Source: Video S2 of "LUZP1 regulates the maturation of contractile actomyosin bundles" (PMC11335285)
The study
The authors remove the leucine zipper protein LUZP1 from human osteosarcoma (U2OS) cells by CRISPR knockout or siRNA, and test what it does in actin stress fibers, the actin bundles of non-muscle cells. They distinguish dorsal stress fibers (attached to a focal adhesion at one end), transverse arcs (thin, curved actomyosin bundles not attached to focal adhesions) and ventral stress fibers (thick bundles attached at both ends).

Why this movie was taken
To follow transverse arcs in a living LUZP1 knockout cell, for comparison with wild type. The cell expresses GFP-actin (green, labels actin) and was re-plated on fibronectin-coated glass. Single panel, one focal plane, Zeiss LSM 880 confocal with Airyscan. Stated as 200 frames at 5 s intervals, shown at 7 frames per second; this file has 100 frames, so the real time per frame is uncertain. No scale is given for the movie.

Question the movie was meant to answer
How do the transverse arcs behave over time in a cell without LUZP1?

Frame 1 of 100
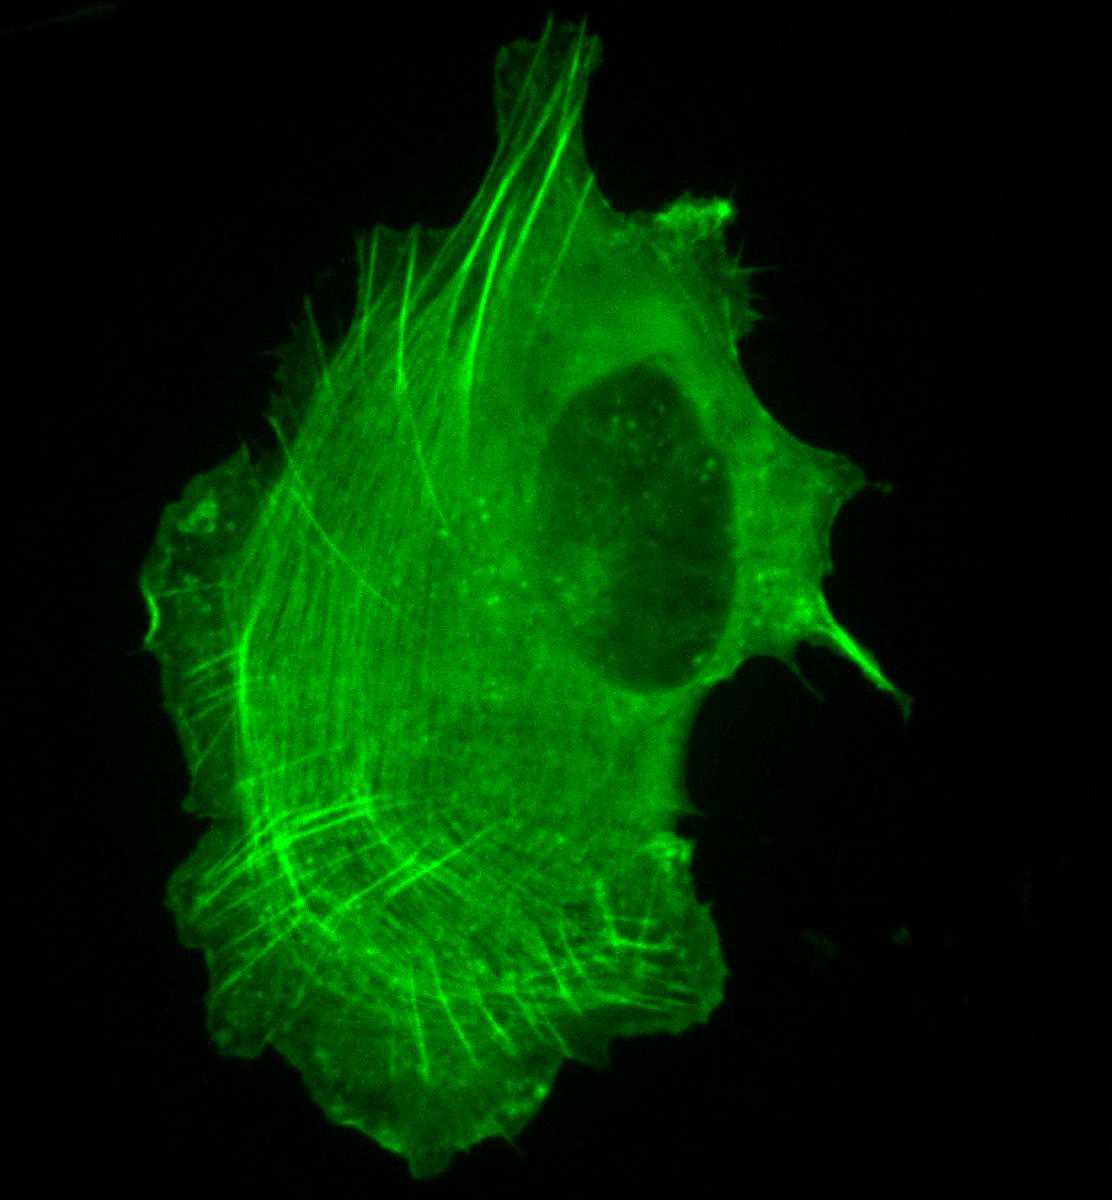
This U2OS cell has spread on fibronectin with its nucleus off to one side and a broad, flat lamella on the other, where GFP-actin reveals three connected actin systems. Dorsal fibers run inward from the lower margin, nearly perpendicular to the edge; from other work, they elongate at focal adhesions, largely by formin-driven assembly, and carry little myosin. Transverse arcs cross them, following the curve of the edge. Arcs are known to assemble near the lamellipodium, recruit myosin II and flow inward while coupled to dorsal fibers, and some fuse into thick ventral fibers anchored at both ends. The experiment asks whether that flow and fusion proceed without LUZP1, assuming this is the knockout cell rather than its wild-type counterpart.

At the start, the cell holds many fine, closely spaced arcs between the outer lamella and the nucleus, with only a few thicker ones near the lamella's outer border. One thick arc bends where bright dorsal fibers meet it, which suggests that the two are linked and under tension. Thick bundles converge into the narrow extension at the opposite end and are probably ventral fibers, although adhesions are unlabelled. Thin, ruffled margins suggest active protrusion. A single frame cannot tell whether the fine arcs are newly formed or failing to merge.

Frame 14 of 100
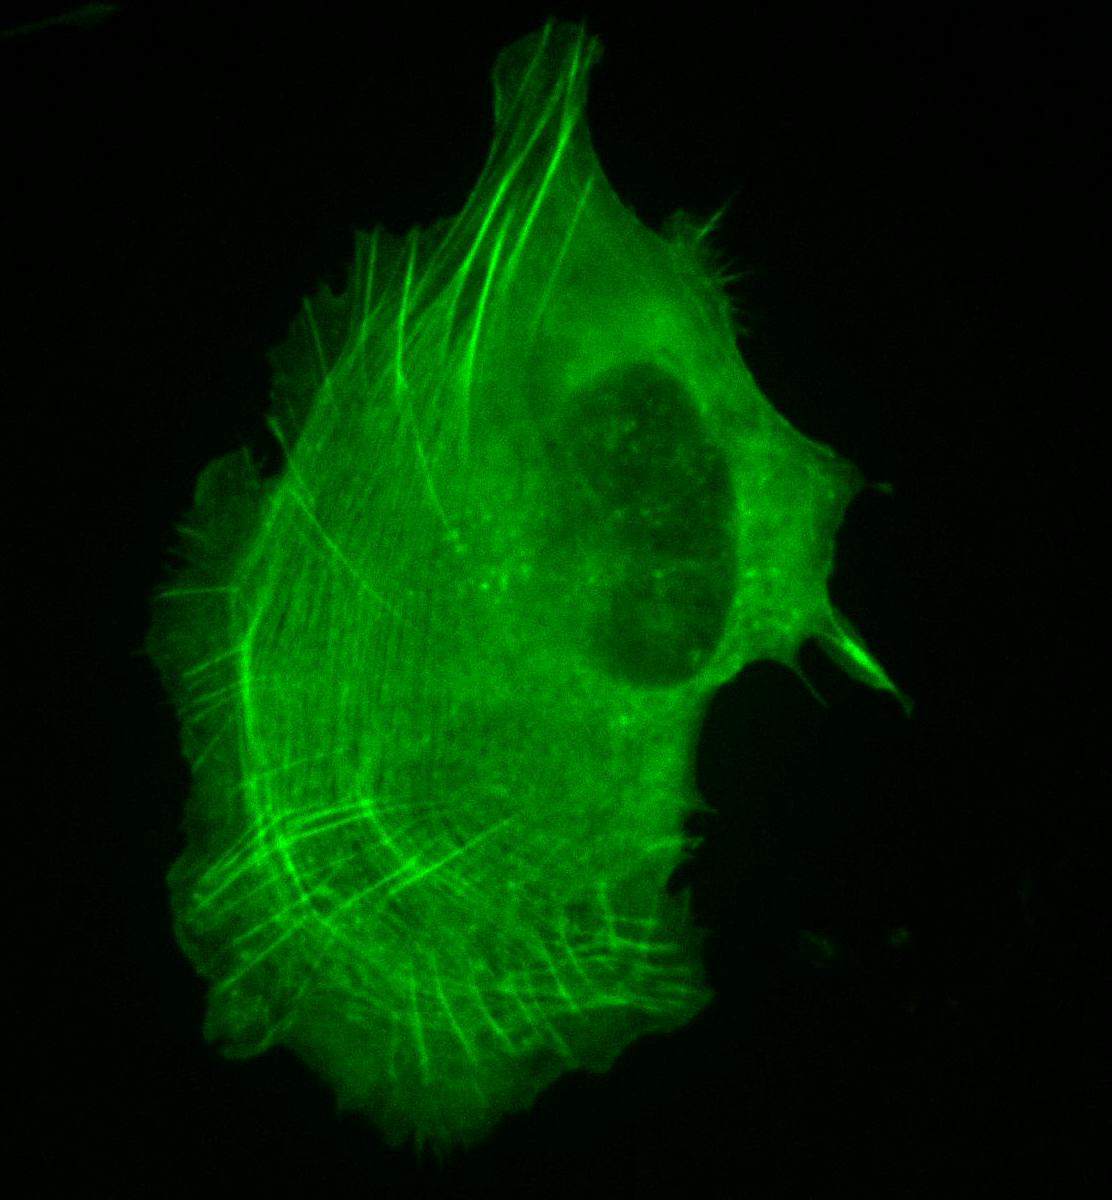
The cell's edge reorganises much faster than its contractile network. Over the first several frames, actin-rich ruffles at several margins fade. The lower lamella then pulls back and becomes fringed with short spikes, and the corner beside the lower dorsal fibers also recedes, while thin lamella fills one gap between the upper fibers. The losses probably reflect a local lull in Arp2/3-driven branched assembly, with retrograde flow continuing and the remaining filaments bundled into spikes. A small focus shift toward the substrate could exaggerate the loss, since ruffles lift off the glass.

The arcs keep their order and spacing but have already begun to creep inward. The outer thick arc and its kinks move together by about 2% of the nuclear width, while the outer tips of the dorsal fibers hardly move. The kinks stay at the dorsal crossings, supporting a mechanical link, but the crossings themselves travel. The inner kinked arc becomes a little clearer, and no fusion is evident. At 5–10 s per frame only one to two minutes have passed, and dorsal fibers in other U2OS cells carry actin inward at about 0.3 µm per minute (PMC7877910), so such a small advance is expected and says nothing yet about LUZP1.

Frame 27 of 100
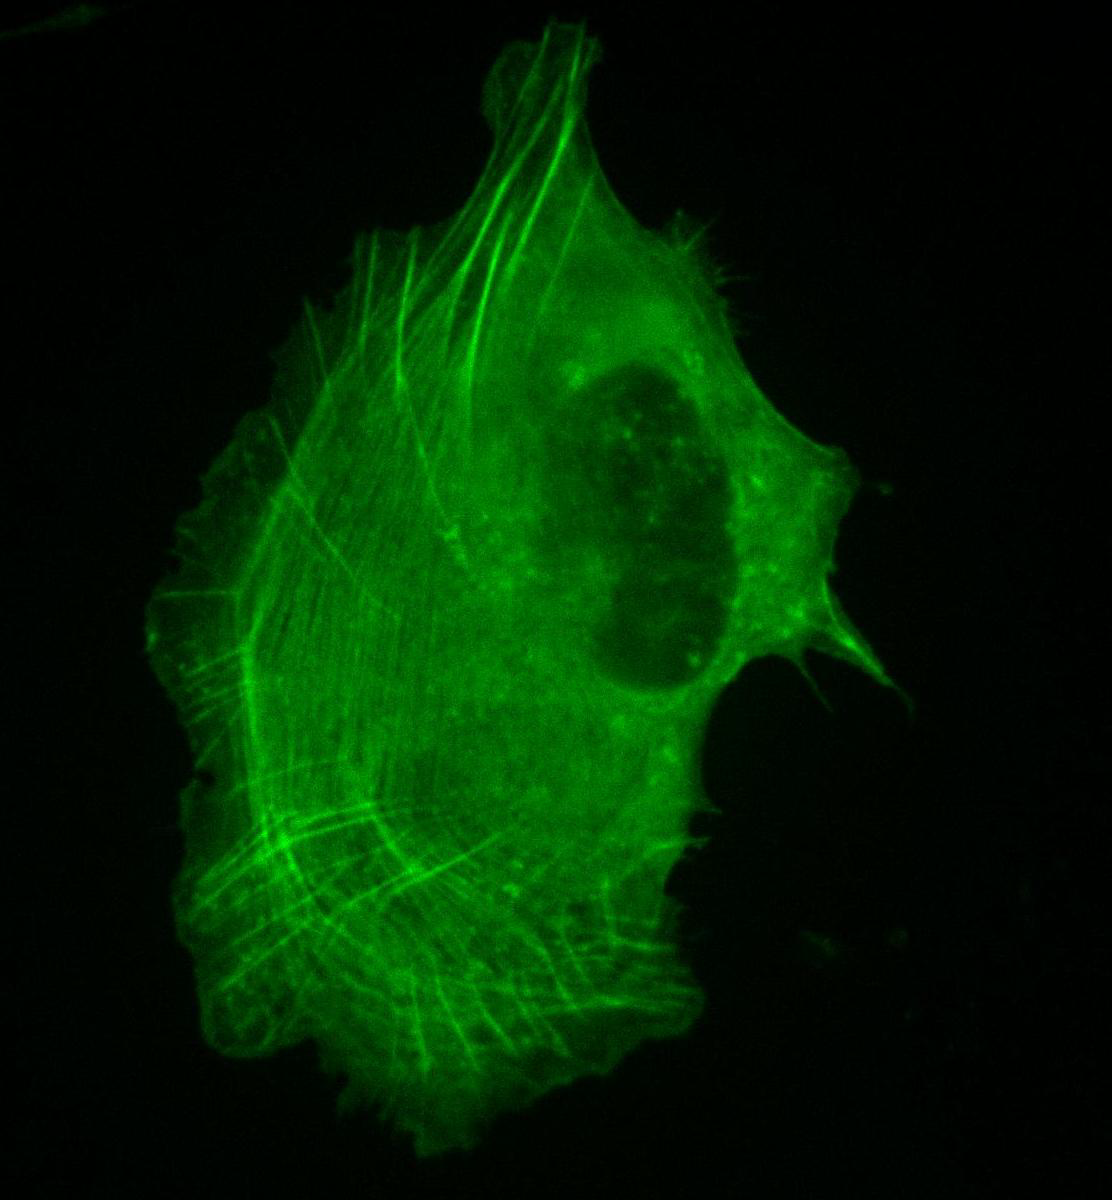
The cell is redistributing its protrusions while its arcs keep creeping inward. Beside the upper outer arcs, the lamella pushes out and fills a notch in the margin, probably through renewed Arp2/3-driven assembly. The lower lamella keeps retracting along one flank and narrows to a blunt tip. The lull proposed earlier was therefore local. At the end of the interval a small round gap opens in the thin lamella beside the short dorsal fibers, probably where the sheet thinned or tore between adhesions.

The outer thick arc advances by a similar small step as before, and its sharp bends travel with it, so the dorsal fibers remain attached to it while their outer tips stay in place. Its lowest stretch fades before reaching the next dorsal crossing, either by losing actin or by leaving focus. A thin strand becomes visible just outside the arc, either a new arc or a filament split from it. The fine arcs remain separate, with no clear fusion. That fits poor coalescence without LUZP1, but slow flow over a short interval would look the same. On the nuclear side, a spike loses much of its bright actin core, more than the general dimming from probable bleaching, suggesting its bundle is disassembling or lifting out of focus.

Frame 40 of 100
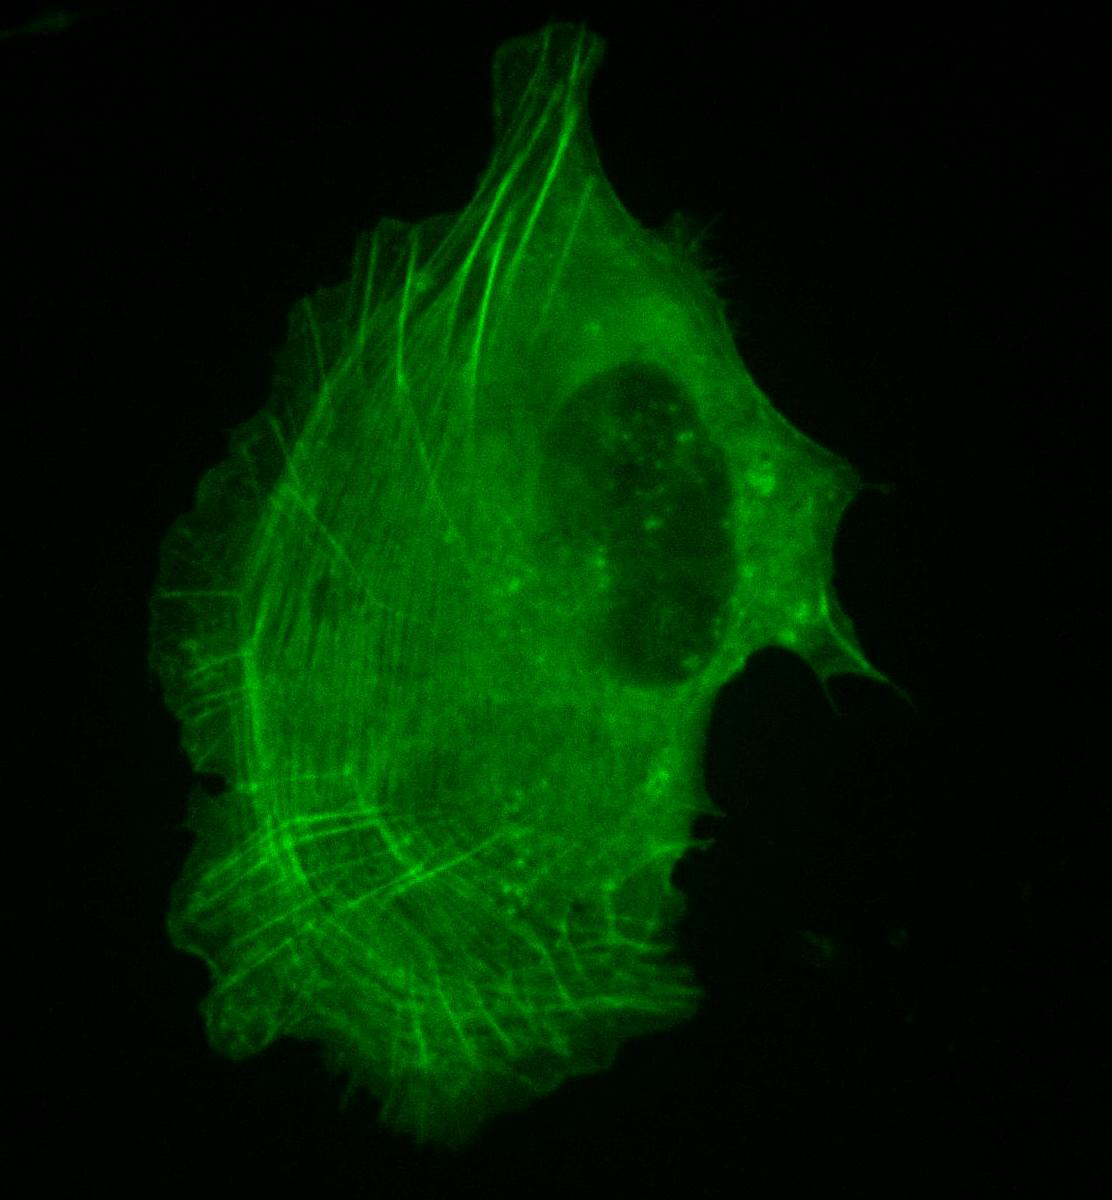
The cell keeps reshaping its margins while its arc network flows slowly inward. On the arc-bearing side, lamella fills in around the outer ends of upper fibers that had protruded as bare spikes, consistent with new branched actin assembly. Close by, the round gap beside the short dorsal fibers enlarges and stays open, so the thin sheet grows and fails at neighbouring sites. Near those fibers, actin puncta gather in the lamella, the adjacent edge briefly brightens, then both subside, probably a short protrusion or ruffling pulse. The nuclear-side spike continues to dim.

Among the upper fine arcs, dark gaps become more distinct and persist. Neighbouring filaments may be drawing together or intervening actin may be thinning, but no clear fusion into a thick bundle follows. The fine arcs move inward at least as fast as the outer arc. The outer arc carries its bends with it while the dorsal tips stay nearly fixed, so the dorsal segments in front of it lengthen, as expected if those fibers grow from their adhesions. Below the main crossing, a second strand now runs beside the outer arc. Separate puncta accumulate near the inner ends of the lower dorsal fibers; they could be actin-coated vesicles or small actin patches, which GFP-actin alone cannot distinguish.

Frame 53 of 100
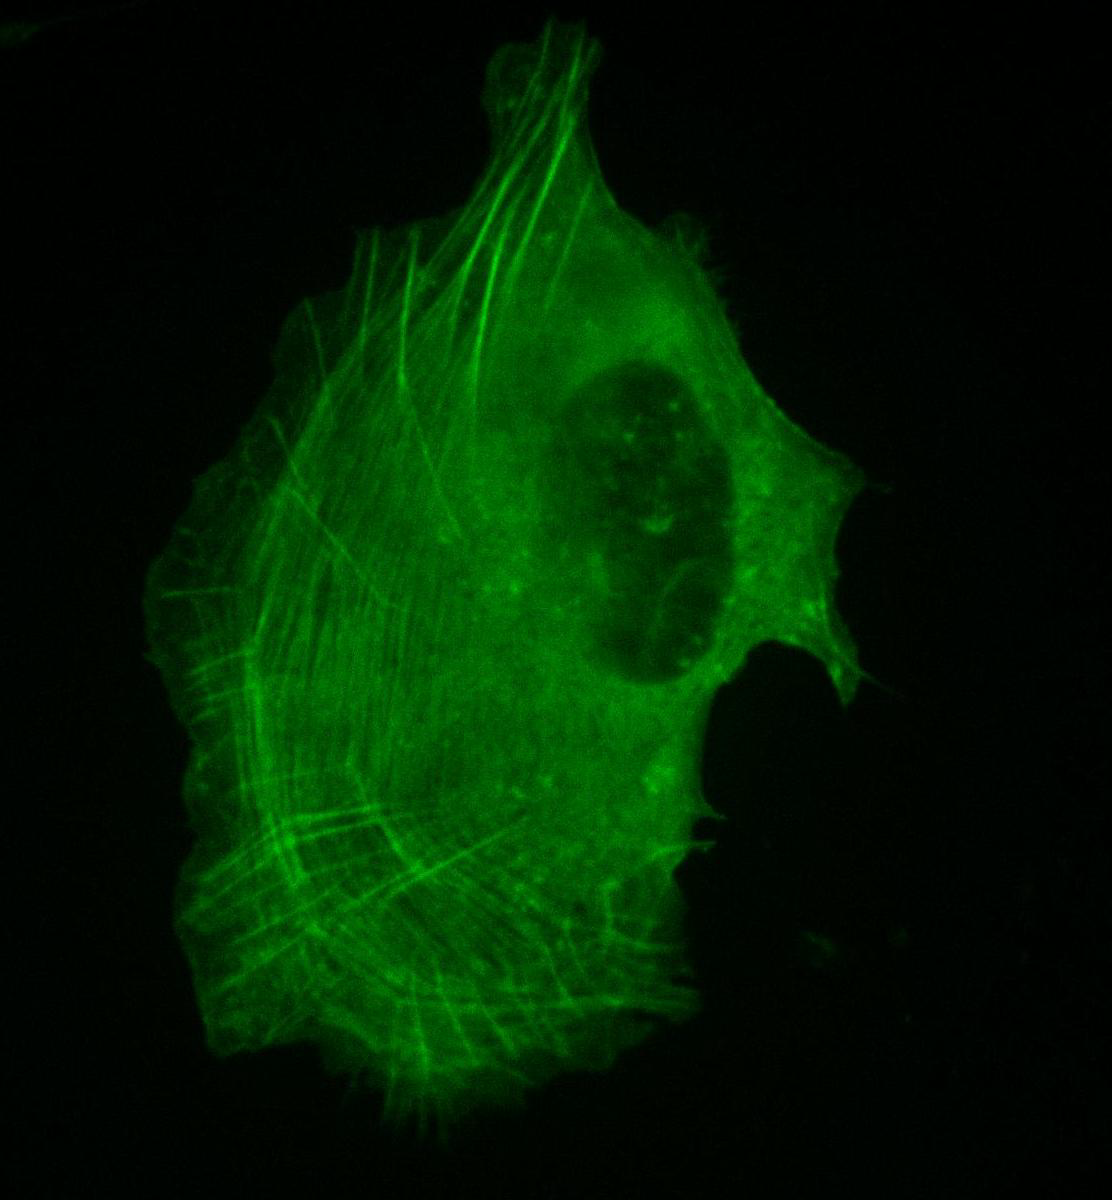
The cell repairs its lamella beside the short dorsal fibers while giving ground elsewhere. The round gap there shrinks and closes midway through the interval, the adjacent edge briefly carrying a bright actin rim, probably branched assembly that reseals the sheet. The scalloped edge below it also evens out. The lamella that had filled in around the upper fiber ends recedes slightly, so that gain was temporary. The lower tip also withdraws into a spiky fringe, and the nuclear-side spike shortens into a blunter tip.

The fine arcs become easier to resolve as separate strands while drifting inward, with dark gaps spreading among them. This favours loss of intervening actin or slight tightening over fusion, although a focus change could sharpen them. Below the main dorsal crossing, two parallel strands are clear, the outer one closing on the arc, which may be an early step of lateral fusion. In other U2OS cells fusion often starts at arc–dorsal connections (PMC4714978). The outer and inner arcs keep their kinks at the crossings as these move inward. Most puncta near the inner dorsal-fiber ends fade, suggesting transient or mobile structures. A curved actin line appears across the nucleus, probably in the cortex above or below it; thin cortical stress fibers are known to assemble under the nucleus (PMC7877910).

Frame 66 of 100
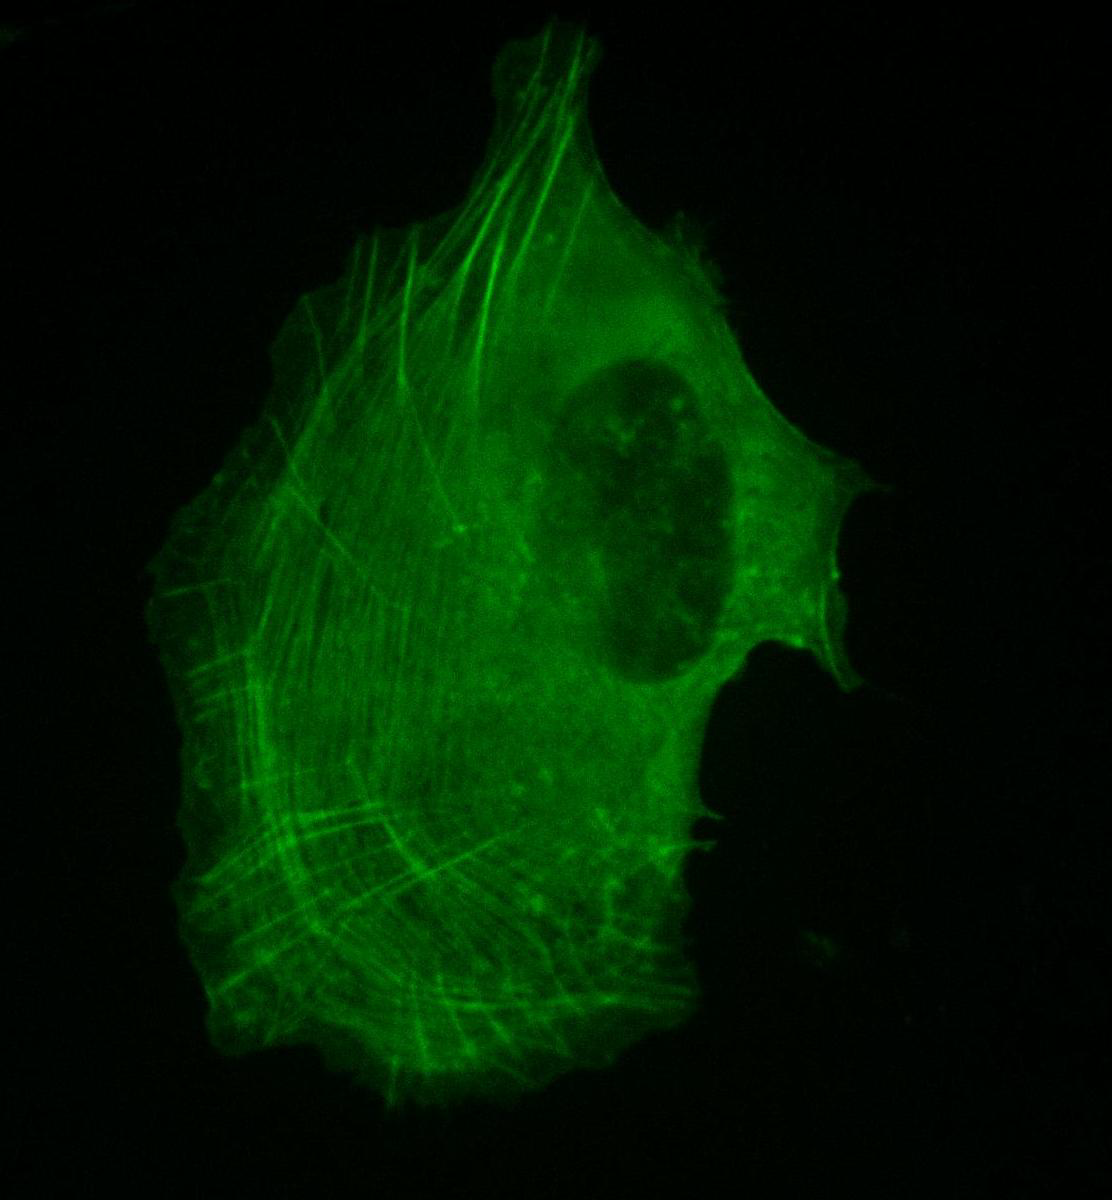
The cell builds new arcs in its outer lamella while older ones flow inward and begin to merge. Between the edge and the outer arc, thin strands strengthen across the short dorsal fibers and extend toward a dorsal fiber higher up. They lie in front of the existing arc, so at least some are probably new arcs rather than pieces split from it. Arcs are known to form at the lamellipodium–lamella border (PMC4714978).

Below the main crossing, the two parallel strands draw together into one diffuse band that reaches the next crossing. Continuous convergence makes local lateral fusion more likely than a focus change. The arc's bends keep moving inward with it, and the inner kinked arc creeps only slightly. The fine arcs remain separate, so coalescence is present at this crossing but not evident among them. Above the short dorsal fibers, the outer arc's upper limb begins to thin.

The spiky fringe at the lower tip is gradually drawn in or disassembled, leaving a smoother margin with one prominent spike. A thin lamella again covers more of the upper fiber ends, whereas the margin beside the upper outer arcs withdraws. The curved actin line over the nucleus disappears, and a punctum brightens near the inner end of a thin dorsal fiber.

